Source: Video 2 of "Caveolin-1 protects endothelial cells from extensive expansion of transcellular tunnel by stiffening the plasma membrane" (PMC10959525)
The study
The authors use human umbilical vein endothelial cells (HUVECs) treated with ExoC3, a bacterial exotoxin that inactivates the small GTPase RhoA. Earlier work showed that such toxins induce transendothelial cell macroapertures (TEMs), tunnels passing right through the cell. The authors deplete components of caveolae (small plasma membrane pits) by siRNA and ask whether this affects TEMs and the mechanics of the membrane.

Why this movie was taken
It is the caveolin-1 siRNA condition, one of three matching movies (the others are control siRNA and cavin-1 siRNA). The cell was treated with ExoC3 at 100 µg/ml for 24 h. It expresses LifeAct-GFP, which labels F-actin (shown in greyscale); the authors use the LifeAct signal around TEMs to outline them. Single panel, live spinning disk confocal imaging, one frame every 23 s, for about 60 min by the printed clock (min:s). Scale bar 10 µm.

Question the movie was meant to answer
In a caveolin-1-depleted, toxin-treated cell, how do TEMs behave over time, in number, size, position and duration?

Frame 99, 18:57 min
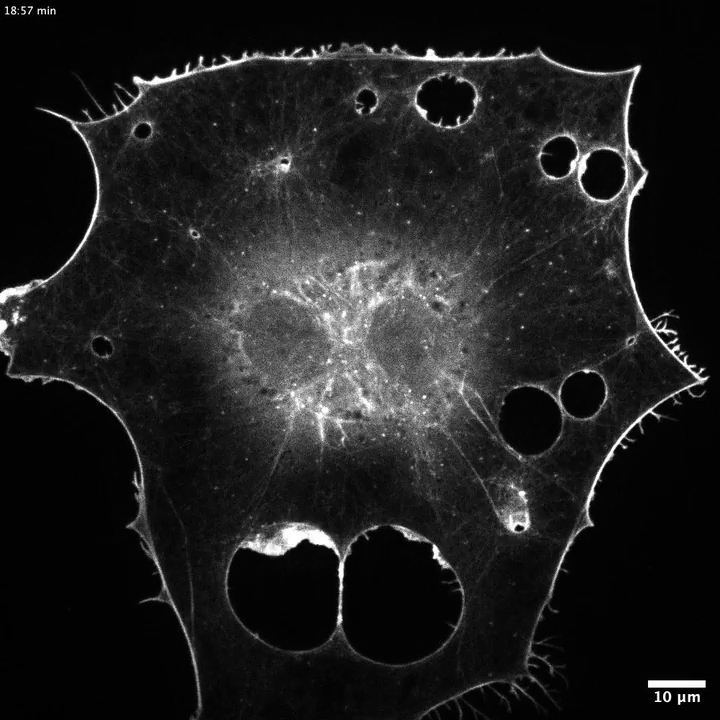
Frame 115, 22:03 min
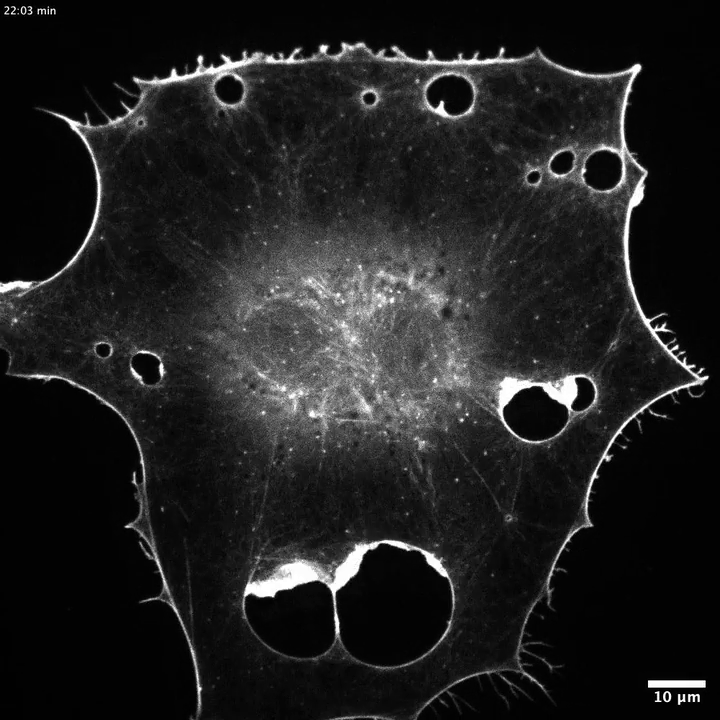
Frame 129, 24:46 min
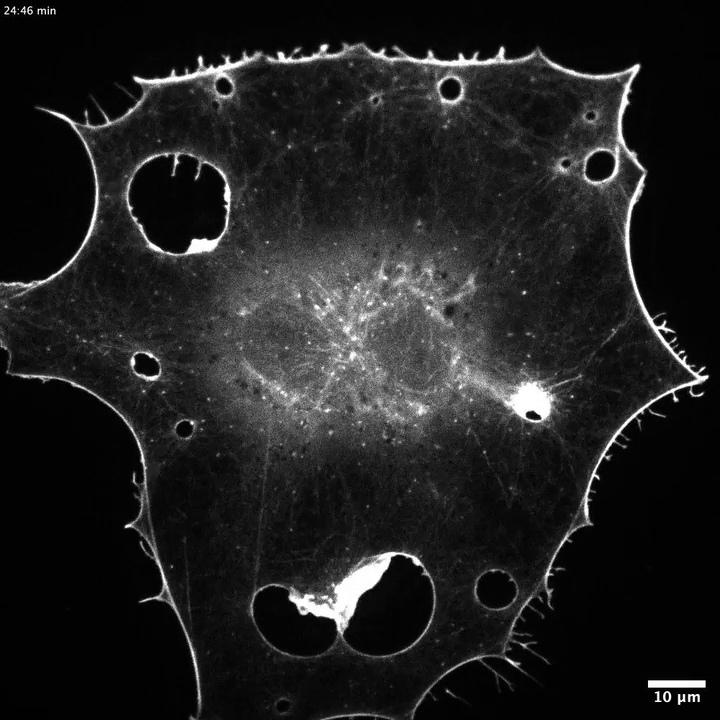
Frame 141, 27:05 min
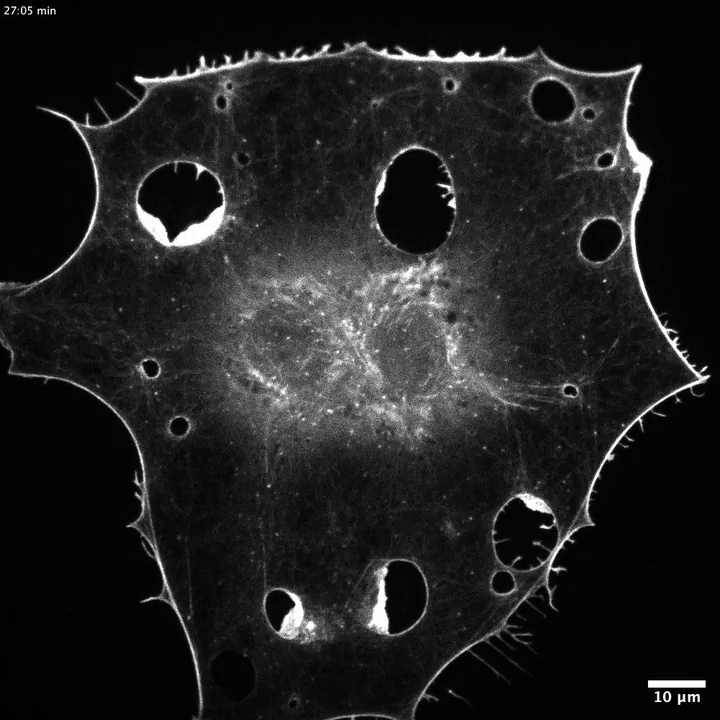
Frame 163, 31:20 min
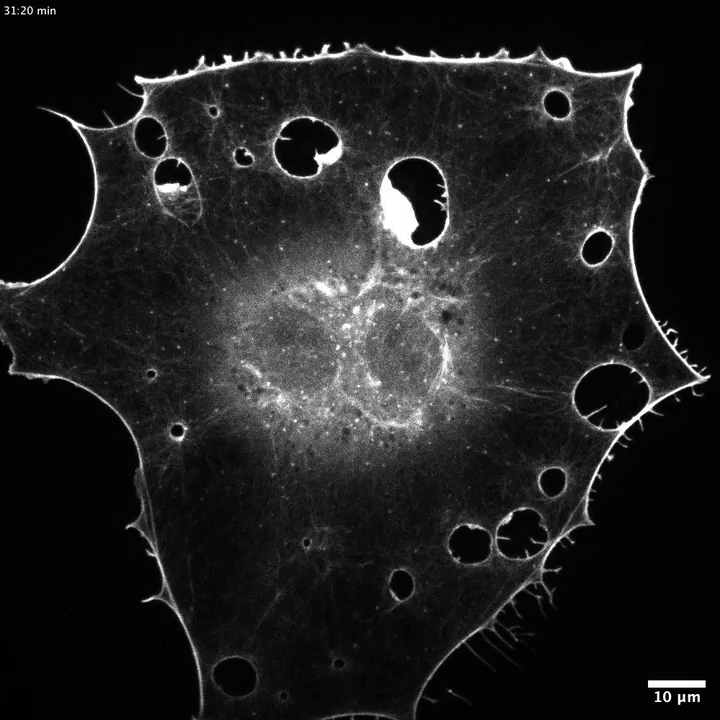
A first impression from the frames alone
Large tunnels recur on one flank of the cell at 11-16 min intervals, like a local rupture-repair cycle. Seen: a large TEM beside the right nucleus at 00:00 seals at about 17:24. New ones open on the same flank at about 18:34, 34:03, 45:39 and 57:39. The 18:34, 34:03 and 45:39 openings partly share territory; the last lies higher on the flank. A small TEM right of the nuclei seals by about 05:25, and another opens at almost the same place by 11:59. The 54:57 lower TEM opens where the 15:52 one had been. Inference: repair may restore a lamella that thins again and ruptures after a delay, as in a relaxation oscillator, so nucleation would be spatially remembered. The count is small, and the 45:39 tunnel overlaps its predecessor by only about a third.

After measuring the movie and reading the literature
Tunnels reopen on one flank, without a clock
Large holes do reopen on the same side of this toxin-treated cell, but not at regular intervals once every opening is counted, and neither memory of the old hole nor a local rupture-repair clock could be shown.

The first reader saw large tunnels return to one flank of a toxin-treated endothelial cell and proposed a local cycle of rupture, repair, thinning and rupture. Thinning itself cannot be tested: the movie shows actin label, not height, and there is one cell per condition.

The four right-flank openings named are real. Three of the four opened 99-100% within the ground of the 704 µm² tunnel present at the start; the last did not. A lower tunnel at frame 285 opened entirely inside an earlier one. All appear abruptly in intact lamella.

The clock does not survive counting. The flank had thirteen births above 28 µm², not four, at intervals of 0.4 to 8.9 min (CV 0.66). Delays from sealing to reopening over shared ground ran from 2.3 to 29 min, no more regular than with birth times shuffled among positions. The 11-16 min figure reflects which events were chosen.

Place is less clear. Sixteen births above 90 µm² overlap earlier tunnels more than random lamella predicts (0.438 against 0.261, p=0.005). Against sites 8-25 µm away p is 0.066, and without the initial giant tunnel as a predecessor 0.155. Tunnels swept 46% of the lamella in the hour, so much reuse is chance. The excess is weak in the cavin-1 movie and not significant in the control. Some memory of place is not excluded.

The proposed mechanism finds no support: healed sites are slightly bright at first, then match their surroundings up to 19 min later. Birth sites were dimmer than matched sites 46 s before opening in 27 of 37 cases here, 42 of 52 in the cavin-1 movie and 14 of 17 in the control. When sites already holding a hole-like spot or near a recent hole are left out, this falls to 13 of 21 here (not significant), 18 of 28 and 10 of 12. Early unsegmented holes may therefore contribute. Dimness also failed to account for the overlap of the largest births.

The paper already plots the recurrence. Figure 4A overlays all opening areas, with overlaps on the right flank, and the text attributes position to minimal cell height. Figure 2 shows sparse actin around tunnels; Figure 3 has no local height map. I found no waiting times in the passages read.

One post hoc lead: ten births above 150 µm² anywhere in this cell were spaced evenly (CV 0.34), but neither other movie shows it, and open area beforehand was not low.

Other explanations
1. Local rupture-repair relaxation oscillator (the reader's), about 7%. For: frames 99, 179 and 237 share ground; the three picked intervals have CV 0.16 (p=0.02 against exponential, but selected). Against: 13 flank births, CV 0.66; delays 2.3-29 min. Healed sites do not dim on average: inside/surround LifeAct 1.14 at 1.2 min (n=24), then 0.96-1.05 to 19 min (n=13). LifeAct may miss thinning, and height is untested.

2. Spatial memory of a healed tunnel, about 15%. For: p=0.005 against a uniform null, p=0.002 after matching dimness, births >90 µm²; p=0.04 against nearby sites for >150 µm². Against: p=0.066 (>90 µm²) and 0.087 (>28 µm²) against nearby sites, 0.155 without the initial tunnel; healed sites look normal.

3. Whole-cell pacing of large ruptures by tension relief, about 10%. It can hold alongside the others. For: 10 births >150 µm², CV 0.34, p=0.0008 against uniform; label permutation p=0.002; CV low for cut-offs 50-200 µm². Against: post hoc, 1 of 3 cells; open area before these births not low (641 vs 653 µm², p=0.47) and consecutive sites not far apart (46.3 vs 47.1 µm).

4. Artefact (drift, duplicated frames, tracking) for the openings themselves, below 3%: abrupt visible holes. For the dimness signal an unsegmented early hole is a serious rival, about 35% in this movie.

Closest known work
Nearest: PMC10959525 (source, opened in passages; Figures 2, 3, 4 viewed). Same: cell, overlap map, preference for low periphery, F-actin-free zones. Left as new: only the statistics, that is irregular delays, borderline overlap against nearby sites, and a tentative dimness before opening.
PMC5490010 (Stefani 2017, opened in passages): dewetting model and actomyosin cable; the reopening in the passages read follows laser ablation of the edge, not spontaneous return to a healed site.
Ng 2017, Tsai 2022, Gonzalez-Rodriguez 2012: seen only as cited in the source (membrane apposition nucleates tunnels; tension drives opening), not opened.
Other searches listed nothing closer.

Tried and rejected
Global threshold segmentation failed on tunnels with bright rims; replaced by contrast-based segmentation, with false patches filtered in tracking. A first randomisation script returned no output; replaced. Local periodicity: rejected. Dimming of healed sites: not seen. Dimness as the cause of overlap: not supported. Consecutive large births far apart: rejected. Low open area before large births: rejected. Even spacing in other movies: not found. Dimness before opening with strict filter: lost significance in the main movie, kept in the other two. Many tests were run without correction, so p values near 0.02-0.05 carry little weight.

